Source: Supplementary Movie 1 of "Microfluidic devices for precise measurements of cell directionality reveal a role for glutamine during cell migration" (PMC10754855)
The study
The authors build microfluidic devices whose narrow channels fork several times in a row, to measure how well epithelial cells keep direction while migrating. They count the branch choices of cells in media with or without certain nutrients. Cells are loaded in a central compartment and can move through collagen-coated channels (7 µm high) toward an outer reservoir of fresh medium; an EGF gradient is expected to form along the channel by itself.

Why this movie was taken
It illustrates the basic assay. It shows a PC9 human lung adenocarcinoma cell expressing GFP-tubulin (green), overlaid on a transmitted-light view of the channel. Single panel: one channel with five successive forks, each offering a dead-end branch and a through branch. The medium used for this movie is not stated. The printed clock runs from 00:00 to 03:45 hours over 16 frames, about 15 min apart (the methods give 20 min for the experiments in general). Scale bar 50 µm.

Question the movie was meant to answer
How does a single cell move along the channel, and which branch does it take at each fork it reaches?

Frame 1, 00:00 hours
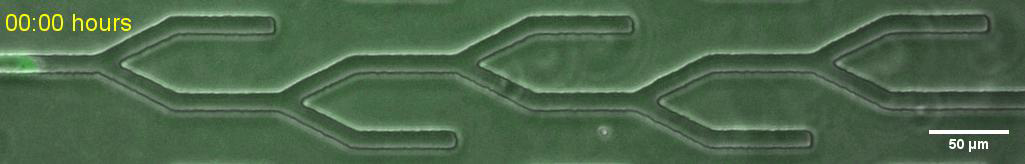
A PC9 lung adenocarcinoma cell has entered the collagen-coated channel and sits in the unbranched stem, its near margin roughly 30 µm short of the first fork. The margin facing the fork is blunt and rounded, with no protrusion visible beyond it, while the other end lies outside the field. The cell may therefore be resting, or even facing back toward the loading compartment; a very thin protrusion could go undetected, and a single frame cannot settle polarity or movement. GFP-tubulin reports microtubules together with unpolymerised tubulin. The signal is strongest about 10 µm behind the visible margin, probably in the thick cell body, and continues more weakly to the edge of view. All five forks ahead look empty.

Confined epithelial cells generally advance by actin-driven protrusion at the front, adhesion to the collagen and actomyosin contraction at the rear, while microtubules help to stabilise the front-rear axis and carry traffic along it. Direction could come from EGF. In other systems, cells deplete an attractant locally, making their own gradient (PMC4794234), for example by receptor-dependent endocytosis of the ligand (PMC13061319). Here the open reservoir would resupply EGF, while a blind branch holds only a small, exhaustible supply. Such a gradient is expected but not visualised, and persistent polarity or confinement alone could also drive forward movement.

Each fork tests the cell's steering. The dead end switches sides from one fork to the next, so a cell that always turned the same way would soon enter one, and reaching the reservoir requires alternating turns.

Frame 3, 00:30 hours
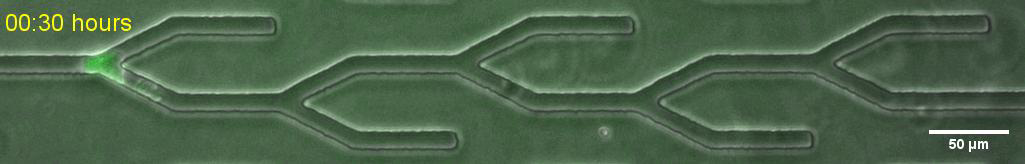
The cell has polarised toward the reservoir, and at the first fork its leading protrusion has entered the through branch. By 00:15 the blunt margin facing the fork had given way to a thin, textured protrusion whose tip advanced about 20 µm, roughly twice as far as the GFP-tubulin-rich body, while the cell also stretched back to the edge of view. By 00:30 the body, having moved nearly 50 µm overall and mostly in the second quarter-hour, fills the junction. The stem behind is clear, so the rear has come forward too. Stretching and then catching up fits front protrusion followed by rear detachment and actomyosin contraction, though neither actin nor myosin is labelled.

The protrusion reaches about 30 µm down the through branch and gives little GFP-tubulin signal, so it is probably a thin, actin-rich lamella holding few microtubules. The body itself also bulges into the mouth of the dead end as a short, blunt lobe containing tubulin, perhaps simply by filling the space, but no comparable lamella shows there. The body has not yet turned, so the choice is not final. EGF could favour this branch, but one fork cannot separate guidance from chance.

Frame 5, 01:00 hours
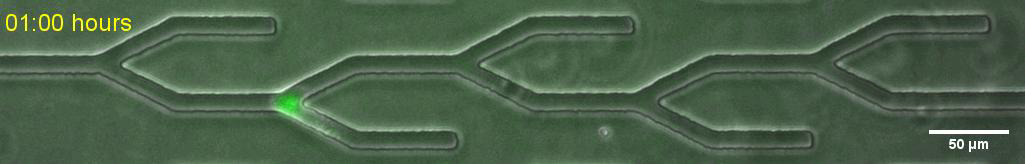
The cell has committed to the through branch at the first fork, but at the second its leading protrusion has entered the dead end. By 00:45 the whole body was in the connecting segment, stretched behind a front about 40 µm ahead. By 01:00 the body fills the second junction, with textured lamella some 30 µm down the blind branch. In the through branch only a short, blunt bulge of the cell reaches the mouth, as it did in the untaken branch at the first fork, with no lamella beyond it. The body covered roughly 120 µm in half an hour, over twice the previous distance, with the rear keeping pace, so adhesion turnover and rear retraction are probably efficient.

Faint GFP-tubulin reaches near the front at 00:45, so the protrusion contains some tubulin, possibly microtubules, more than I suggested earlier.

The cell is probing the same side twice, so the first choice need not have been guidance. Any EGF difference at the junction may be too shallow to bias the protrusion, and the blind branch's trapped ligand may still be undepleted. The body has not turned, so the cell could still retract and switch. The protrusion was already well inside the blind branch when first seen there, so an earlier, brief probe of the other branch could have fallen between frames.

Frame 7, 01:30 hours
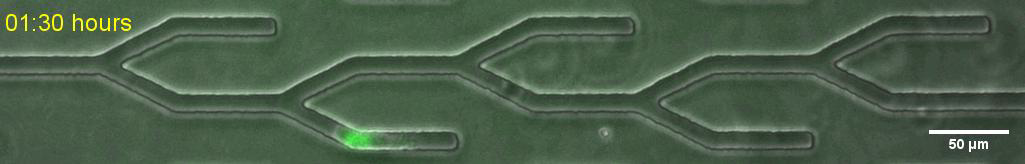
The cell has committed to the dead end at the second fork, following its leading protrusion rather than switching. By 01:15 the body and rear had left the junction, with no protrusion visible in the through branch. By 01:30 the body has rounded the bend, with textured lamella carrying faint GFP-tubulin about 25 µm ahead and a similar length of empty channel before the end wall. Front-rear polarity is intact, so at both forks the body went where the lamella was first seen. Any EGF difference here was evidently not enough to redirect the cell, and persistence of the existing front is a simpler explanation.

The body covered only about 50 µm, less than half the previous half-hour's distance, so it slowed before the visible front reached the wall. Turning is a poor explanation by itself, because the cell rounded a similar corner and bend at the first fork during its fastest quarter-hour. Water trapped ahead of a channel-filling cell could resist it; in neutrophils, raised hydraulic resistance in one branch biases following cells toward the other (PMC7220926), but pressure is not measured here. Falling ligand in the blind branch, or an ordinary change in the cell's own speed, would also fit.

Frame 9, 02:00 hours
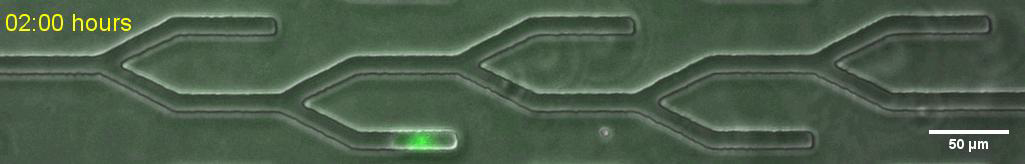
The cell has run out of channel: its front reached the end wall by 01:45, and the rear kept moving in behind it, compacting the cell against the wall. The cell's visible length shrank from roughly 50 to about 40 µm by 02:00, while the body's advance slowed from about 24 to 16 µm per quarter-hour. Protrusion is physically blocked, but rear detachment and retraction, probably driven by actomyosin, evidently continue. The bright transmitted-light rim at the wall suggests a thicker, blunter front, perhaps as the lamella is pressed up.

Trapped water did not keep the cell from the wall, and the front did not slow further as the space ahead shrank, so hydraulic resistance was no barrier; fluid may leak past the cell. Whether it contributed to the earlier slowing remains open.

At 01:45 faint GFP-tubulin lay mainly ahead of the body, but by 02:00 a dimmer zone extends behind it too. The rear advanced only about 11 µm while the body advanced 16, so the body now lies some 5 µm further from the rear margin than it did during migration. The body has probably been carried forward into the space of the collapsing lamella. No new protrusion leads back toward the junction, so the cell has not visibly reversed polarity.

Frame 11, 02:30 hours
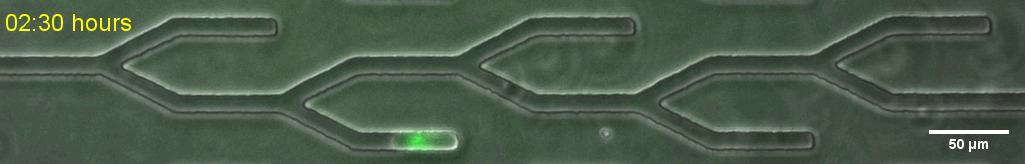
The cell has stalled at the end wall. Its front still presses against the wall and its rear, which had drawn in by about 11 µm in the quarter-hour before 02:00, no longer moves, so the cell holds a length of about 40 µm. The rear margin is now a smooth, rounded edge, with no protrusion heading back toward the junction. Contraction at the rear is probably balanced by the blocked, compressed front, perhaps with adhesions to the collagen also holding the cell in place.

The GFP-tubulin-rich body shifted only about 2 µm away from the wall by 02:15 and then held, too little to call a reversal. It could be slight elastic relaxation, or microtubules and organelles rearranging inside a stationary cell. To back out, the cell would probably have to weaken the old front and build a new one at its former rear, perhaps redistributing Rac and Rho activity, which this reporter cannot show. No EGF cue, if one is present, has visibly redirected the cell yet.

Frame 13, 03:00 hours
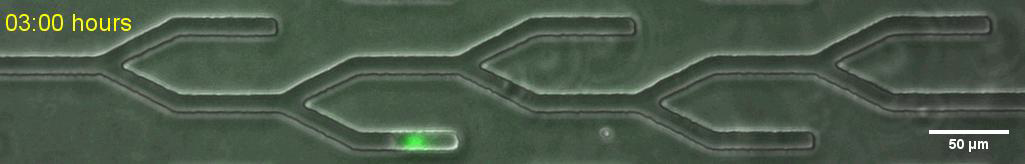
The cell stays parked at the end wall, but its interior has settled a little further toward the former rear. The GFP-tubulin-rich body moved another 2-3 µm away from the wall by 02:45 and then held there to within about 1 µm, while both ends of the cell stayed in place. It now sits about 13 µm from the rear margin and 27 µm from the wall. With the earlier shift, the total is about 4 µm over an hour, so quick elastic relaxation is less likely than I suggested, though slow relaxation remains possible. The body has returned to about the distance from the rear that it kept during migration, so the cell may simply be restoring its usual layout after being pushed together, rather than repolarising. Microtubules, and perhaps the nucleus and centrosome, are probably being repositioned inside a stationary cell, though neither organelle is labelled.

The rear margin looks less crisply rounded by 03:00, with slightly darker texture just beyond it. This might be a thin new protrusion, but it carries no clear GFP-tubulin, and similar faint shading was there before. The old front still fills the blind end, so the cell has not yet reversed.

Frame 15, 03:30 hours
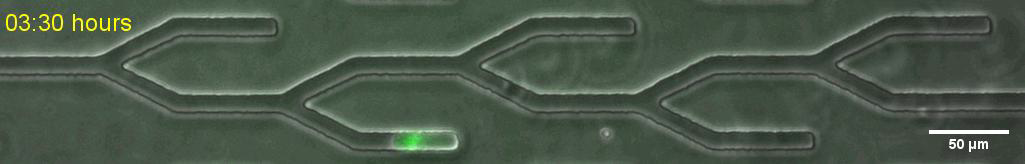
The cell remains parked at the end wall, with its GFP-tubulin-rich body still nearer the former rear. The body moved another 1-2 µm away from the wall by 03:15 and then held, giving roughly 6 µm since the cell finished compacting. Brighter signal now begins closer to the rear margin than it did at 03:00, mostly from the 03:15 shift, while weaker signal still extends toward the wall. Microtubules may be extending into the old rear, or the thick cell body and its soluble tubulin may simply be settling there; the reporter cannot separate these.

Both ends of the cell have barely moved, so this is internal rearrangement without migration. The rear margin is again smooth and rounded, with no growing extension beyond it, so the possible protrusion I raised at 03:00 is not supported. The layout, with the body near the rear and a longer, tubulin-poor region facing the wall, is still that of the cell as it migrated, only shortened in front. That fits slow settling with the old polarity kept better than preparation to reverse. A reversal would need more than a tubulin shift: in other tightly confined cells it requires actin polymerisation at the new front (PMC11495937).

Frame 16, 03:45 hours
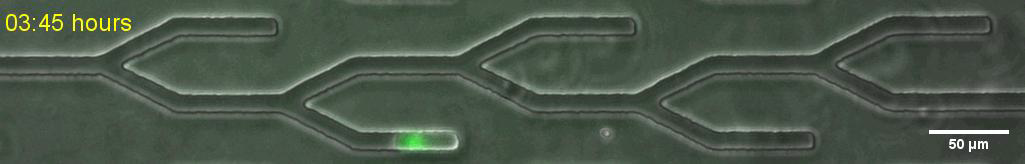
The cell ends the movie still parked at the blind end of the second fork, about 1 h 45 min after it finished compacting there, without having reversed. The tubulin drift toward the former rear did not continue: the GFP-tubulin-rich body has held its place to within about 1 µm since 03:15, the rear margin is still smooth and rounded, and the signal near it has changed little. The body has thus stopped at about the distance from the rear that it kept during migration. The drift was therefore probably a slow settling after compaction rather than a new axis being built.

Reversal would probably require actin-driven protrusion at the old rear, and none is visible; adhesion, compression or lingering polarity toward the wall may hold the cell. Any EGF cue has not drawn it out.

Overall, the cell took the through branch at the first fork and the dead end at the second, and never reached the other three. Two choices cannot separate guidance, persistence and chance, so many cells must be counted.

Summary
A PC9 cell first shows a blunt margin facing the fork, then by 00:15 sends out a thin protrusion and moves through the collagen-coated channel as a polarised unit: the protrusion explores ahead, the GFP-tubulin-rich body follows and the rear draws in. Actin protrusion and actomyosin contraction probably power this, but neither is labelled. By 00:30 the body had moved from the stem to the first fork, where the protrusion entered the through branch. The cell committed by 00:45 and moved fastest from 00:30 to 01:00, covering about 120 µm. At 01:00 its protrusion entered the dead end at the second fork, and body and rear followed by 01:15. The cell then slowed, reached the end wall by 01:45 and compacted against it by 02:00, at about 40 µm long. It stayed there until 03:45. While both ends held still, its tubulin-rich body shifted about 6 µm back from the wall by 03:15, to the distance from the rear it kept during migration, then stopped. No new protrusion formed at the rear, so the cell did not reverse. An EGF gradient is expected but was not visualised.

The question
The cell moved forward in every frame until the wall, stretching and catching up, through two forks: it took the through branch at the first (00:30-00:45) and the dead end at the second (01:00-01:15). Both turns were to the same side. It stopped at the blind end (01:45-03:45) and never reached the other three forks. The movie answers clearly which branches this cell took. It answers how the cell moves only partly: the sequence of protrusion, body and rear is visible, but the forces and guidance cues are not. One correct and one wrong choice cannot separate EGF guidance, persistence and chance; that needs counts from many cells.

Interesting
First, at both forks the body went where the lamella was first seen, while the other branch held only a short, blunt bulge of the cell at its mouth. The early front may fix the choice. Confidence is low to moderate, as thin or brief protrusions could be missed between frames 15 minutes apart. Test: image labelled actin every minute in many cells, or activate Rac optically in the opposite branch.

Second, the cell slowed after entering the dead end, before its visible front reached the wall. Turning alone is unlikely, since a similar corner and bend at the first fork fell within its fastest quarter-hour. Trapped water, ligand depletion or ordinary speed variation could explain it. The slowing is fairly certain, its cause is not. Test: compare equally bent open and blind branches, with a vented end wall and with uniform EGF.

Third, the blocked cell let its tubulin-rich body slip back from the wall without reversing in 1 h 45 min. The body ended at its usual distance from the rear, so the shift looks like settling after compaction with the old polarity kept. The shift is small, so confidence is moderate; its meaning is a guess. Test: label the nucleus, centrosome and actin, film longer, and perturb microtubules or Rho kinase.

